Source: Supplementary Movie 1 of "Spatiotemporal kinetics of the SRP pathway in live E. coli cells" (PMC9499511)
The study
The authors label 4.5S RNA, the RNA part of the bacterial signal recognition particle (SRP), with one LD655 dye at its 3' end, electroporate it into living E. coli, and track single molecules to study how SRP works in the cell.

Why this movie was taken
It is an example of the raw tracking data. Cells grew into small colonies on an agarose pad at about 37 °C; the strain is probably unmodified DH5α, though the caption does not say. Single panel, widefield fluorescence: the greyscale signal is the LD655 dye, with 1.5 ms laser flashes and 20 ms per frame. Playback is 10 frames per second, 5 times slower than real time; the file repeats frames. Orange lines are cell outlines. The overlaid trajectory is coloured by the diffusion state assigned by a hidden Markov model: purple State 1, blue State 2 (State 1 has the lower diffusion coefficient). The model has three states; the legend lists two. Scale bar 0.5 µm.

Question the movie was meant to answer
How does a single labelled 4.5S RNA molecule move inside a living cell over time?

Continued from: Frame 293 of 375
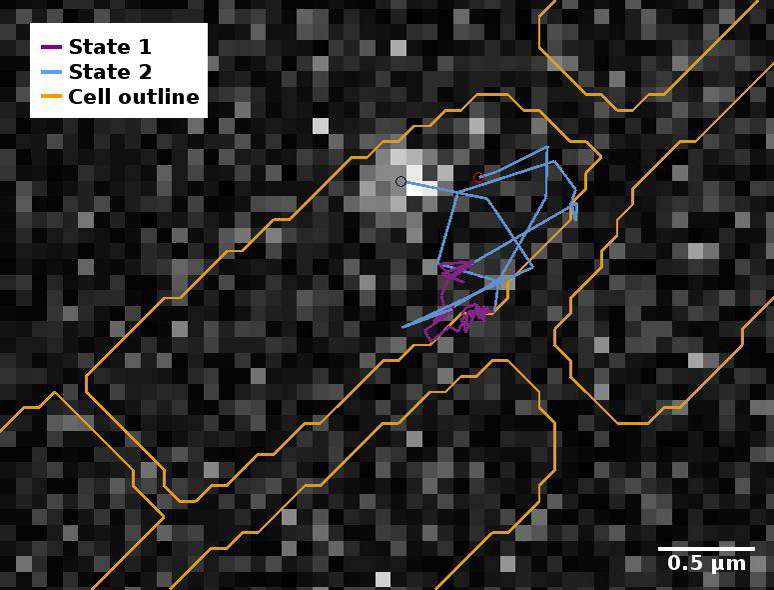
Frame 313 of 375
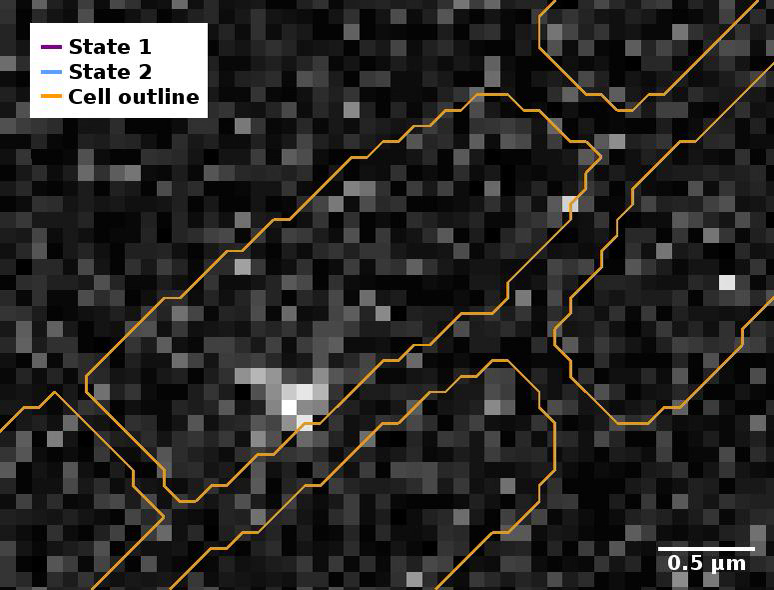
The tracked 4.5S RNA has gone from its last position, and its trajectory, from before capture through release, ends in mobile State 2. For about 60 ms no molecule is clear. A faint, broad haze then appears at the opposite long wall in the other half of the cell, straddling the wall and the gap to the neighbour. After another 60 ms a compact spot lies near the far pole. One frame later a bright, still untracked spot lies about 0.4 µm back toward mid-cell, about 1.3 µm from where the track ended.

This is probably the same RNA, since no bright spot remains in its old half, and its fading suggests defocus rather than bleaching. Reaching the haze in about 80 ms would happen about once in 50 times at the pre-capture 1.4 µm²/s, but about once in ten at the average since release. The faster third state is therefore possible but not needed; the haze could also be a molecule in the neighbour. The last 0.4 µm shift indicates a mobile RNA. The spot lies just inside the wall, but one sharp position cannot show membrane docking.

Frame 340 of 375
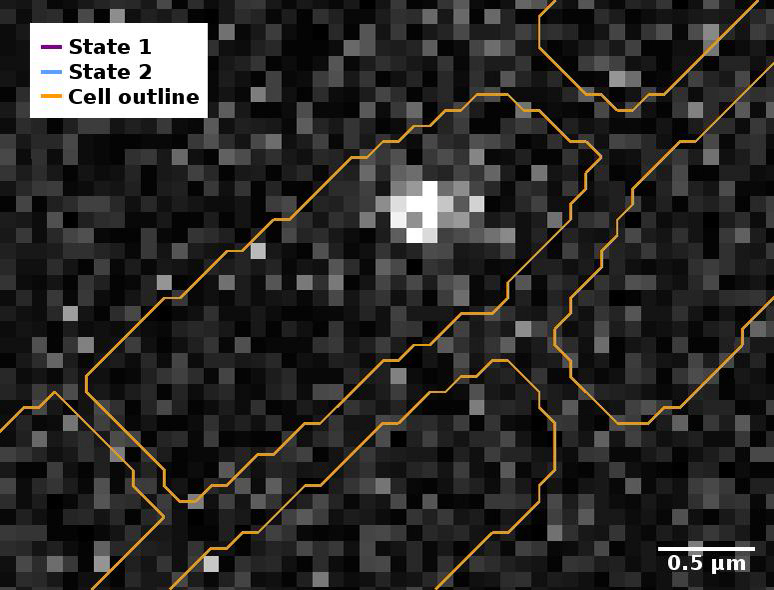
The 4.5S RNA stays mobile and uncaptured, travelling back from the far half of the cell into the half where it was earlier held. The sharp spot at the long wall is already about 0.35 µm away, in the interior, after roughly 20 ms, which argues against lasting docking there. It then spends two frames near the opposite wall, fades to a haze and turns back through the interior. Its three clearest 20 ms steps, 0.2 to 0.4 µm each, give about 1.2 µm²/s, close to its mobility before capture; the haze positions are too poorly located to add much.

A broad haze then straddles the gap to the neighbouring cell, a faint signal follows in the interior about 0.5 µm away, and after another 0.45 µm a bright spot appears farther across the cell. If all three are the same RNA, about one step in ten would be that long at this mobility, so the faster third state is not required. The haze could instead be a molecule in the neighbour. No track links these positions, so identity and state remain unproven, and the bright spot alone does not show binding.

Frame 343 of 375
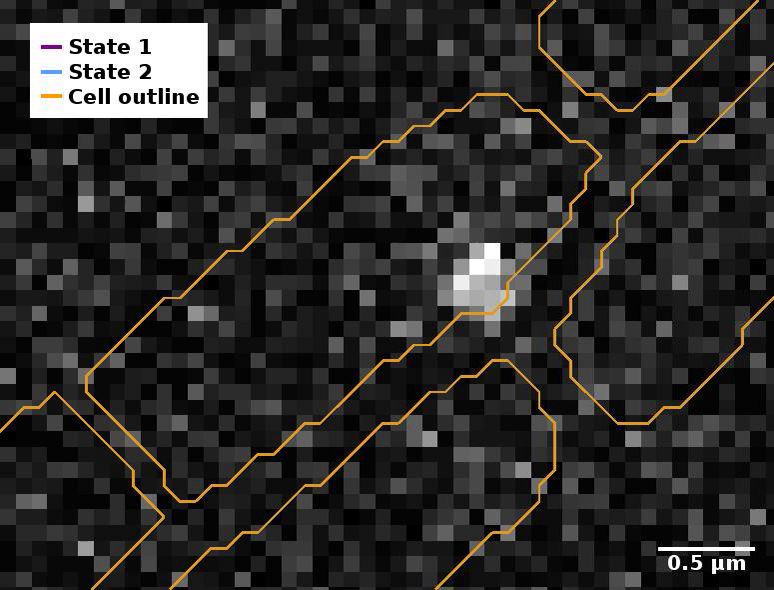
The 4.5S RNA is still mobile. The RNA that was sharp in the cell interior was not held there even into the next 20 ms frame: it now lies about 0.5 µm away, roughly 0.1 µm inside the long wall near the pole. No spot remains at the previous site, so one moving molecule is the simplest reading, though no track links the two positions.

At the 1.3 to 1.6 µm²/s seen before capture, about one step in seven would be this long by chance, so this step alone does not require the faster third state. It does argue against the RNA riding a ribosome or membrane protein throughout the step.

The RNA is again close enough to the inner membrane to meet FtsY or SecYEG, but free diffusion in a cell 1 µm wide brings it there often. Only staying for several frames, as in the earlier 1.45 s slow episode or the 80 ms recapture, would suggest new targeting.

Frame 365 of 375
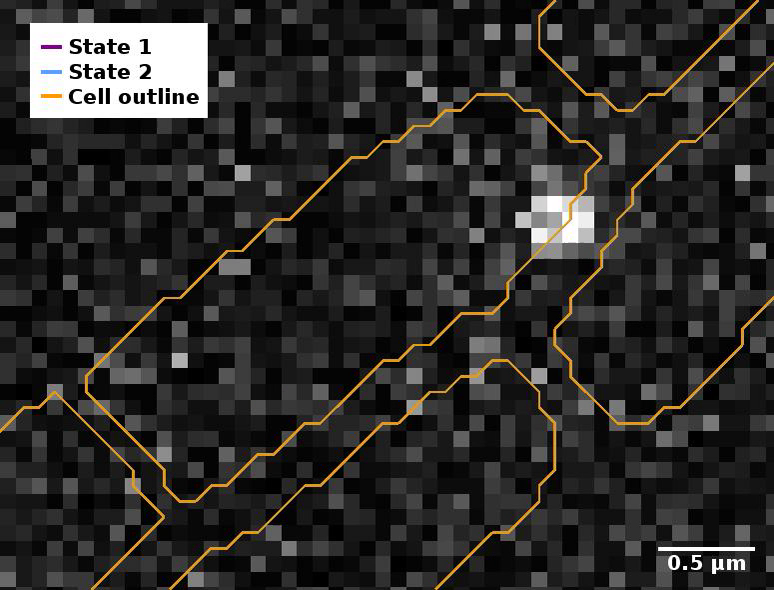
The 4.5S RNA keeps roaming its half of the cell, and the wall did not hold it. From its sharp position there it is lost to near noise for about 40 ms, then appears on the far side of the interior about 0.65 µm away. It turns back and reaches the first wall as a haze, is sharp again in the interior one frame later, and after another 20 ms and about 0.6 µm is bright at that wall, about 0.5 µm closer to the pole than before. These untracked, approximate positions give about 1.6 µm²/s over about 180 ms, so the mobile form seen before capture explains them.

The return of a bright spot means the dye had not bleached, if this is one molecule. During a 1.5 ms flash, an RNA this mobile moves only about 0.1 µm, so the hazes are mainly excursions in depth.

The last step would be that long about once in 14 times by chance. The present brightness at the outline shows good focus, not capture: the RNA arrived within the last frame, and docking would need it to stay.

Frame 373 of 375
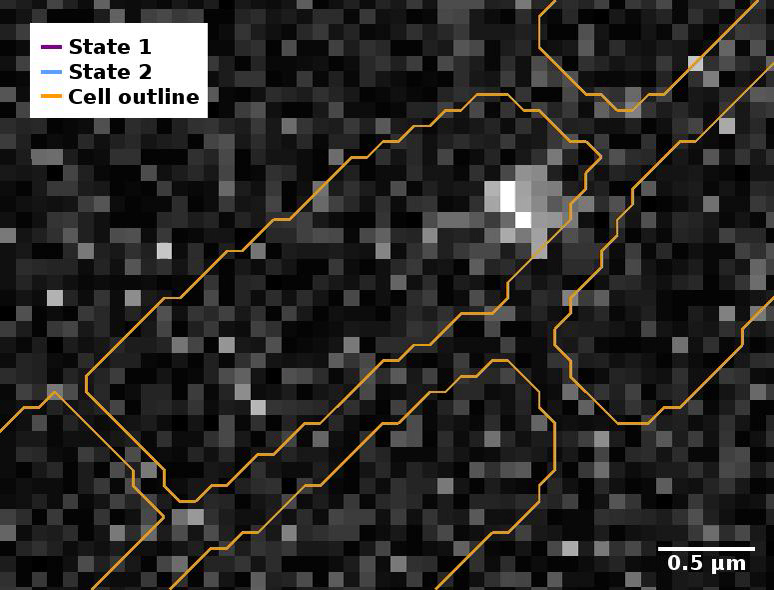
The wall did not hold the 4.5S RNA even into the next 20 ms frame. It moves about 0.3 µm back into the interior, so its earlier brightness at the outline was not lasting docking. One frame later that spot has gone and only a faint, broad haze remains, about 0.5 µm away beside the long wall and spilling into the gap toward the neighbours. After another 20 ms the RNA is bright again within about 0.1 µm of the spot it had left.

If the haze is the same RNA, defocused near the wall, it went out and came back. Two such steps at 1.2 µm²/s are unlikely by chance, unless blur exaggerates the distance or the RNA entered the faster third state. Alternatively, the RNA stayed near one site while its dye blinked, and the haze is a molecule in a neighbour. A free RNA would be this close again after 40 ms about once in 20 times, so a brief ribosome contact is possible but unproven. No track is drawn here, leaving the 1.45 s slow episode and the 80 ms recapture that followed it as the only captures assigned.

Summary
SRP, made of 4.5S RNA and Ffh, samples translating ribosomes, holds those exposing hydrophobic signals, docks with FtsY at the inner membrane, hands the ribosome to SecYEG and is recycled. The movie shows only the RNA; its partners are inferred. In real time (about 8 ms per file frame), a labelled RNA appeared within the first 0.15 s and diffused in State 2 at about 1.3–1.6 µm²/s through one half of the cell, repeatedly reaching the wall and polar cap without lasting capture. After a 0.75 µm jump at about 0.7 s, it entered State 1. It lingered in the projected interior for about 0.2 s, then settled at the long wall and became almost immobile. It came loose at about 2.15 s, after roughly 1.45 s, was recaptured in State 1 for about 80 ms some 0.2 µm along the wall, and escaped at about 2.26 s. Its six State 2 steps after the long hold gave about 2.4 µm²/s. The track was gone by 2.4 s. Untracked signal, probably the same RNA, stayed largely mobile until the movie ended at 3 s. One complete targeting round would fit, but handover was not seen.

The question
The movie answers this partly. A single 4.5S RNA alternates between random diffusion across the cell and capture lasting from tens of milliseconds to over a second, rather than travelling steadily toward the membrane. Frames 18–88 show the mobile State 2 (frame 55 is the polar-cap entry), 88–118 the switch to State 1, 118–260 the tightening hold at the wall (165 shows it there), 270–273 the first release, 273–283 the recapture and 285–293 the escape. The switching and contrast in mobility are clear. The binding partners, motion in depth and any third-state spells are not, and identity is uncertain at long jumps and wherever no track is drawn. One molecule cannot give typical dwell times or state frequencies.

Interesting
1. The RNA slowed in the projected interior before reaching the side wall. This could be cytoplasmic capture by a ribosome followed by delivery, but the upper or lower membrane projects to the same place. Confidence is low; 3D tracking with labelled ribosomes and FtsY would test it.

2. At the wall, motion fell to about 0.01 µm²/s or less, slower than the 0.03–0.06 µm²/s of most translating ribosomes (PMC8986856) or the roughly 0.2 µm²/s of many membrane proteins (PMC7809386). A ribosome or polysome anchored at active translocons could explain it, as could sticking. The near-immobility is well supported, its cause is not. Compare puromycin with chloramphenicol, FtsY depletion, and RNA mutants defective in Ffh binding or GTPase activation.

3. Release came in two stages: two free steps, a recapture of about 80 ms close by, then escape. The RNA may have met another partner while still beside the membrane, or let go incompletely. Confidence is good that it slowed again, low for the cause; many release events would show whether quick rebinding is common.

4. Before capture the RNA moved at 1.3–1.6 µm²/s, far slower than free tRNA (PMC5314786) but only slightly slower than large mobile proteins (PMC7809386), so State 2 could be free SRP or an average over rapid ribosome sampling. It was no slower after release and perhaps faster, on few steps. Confidence in the cause is low. Faster imaging, translation inhibition and a size-matched control RNA would help.

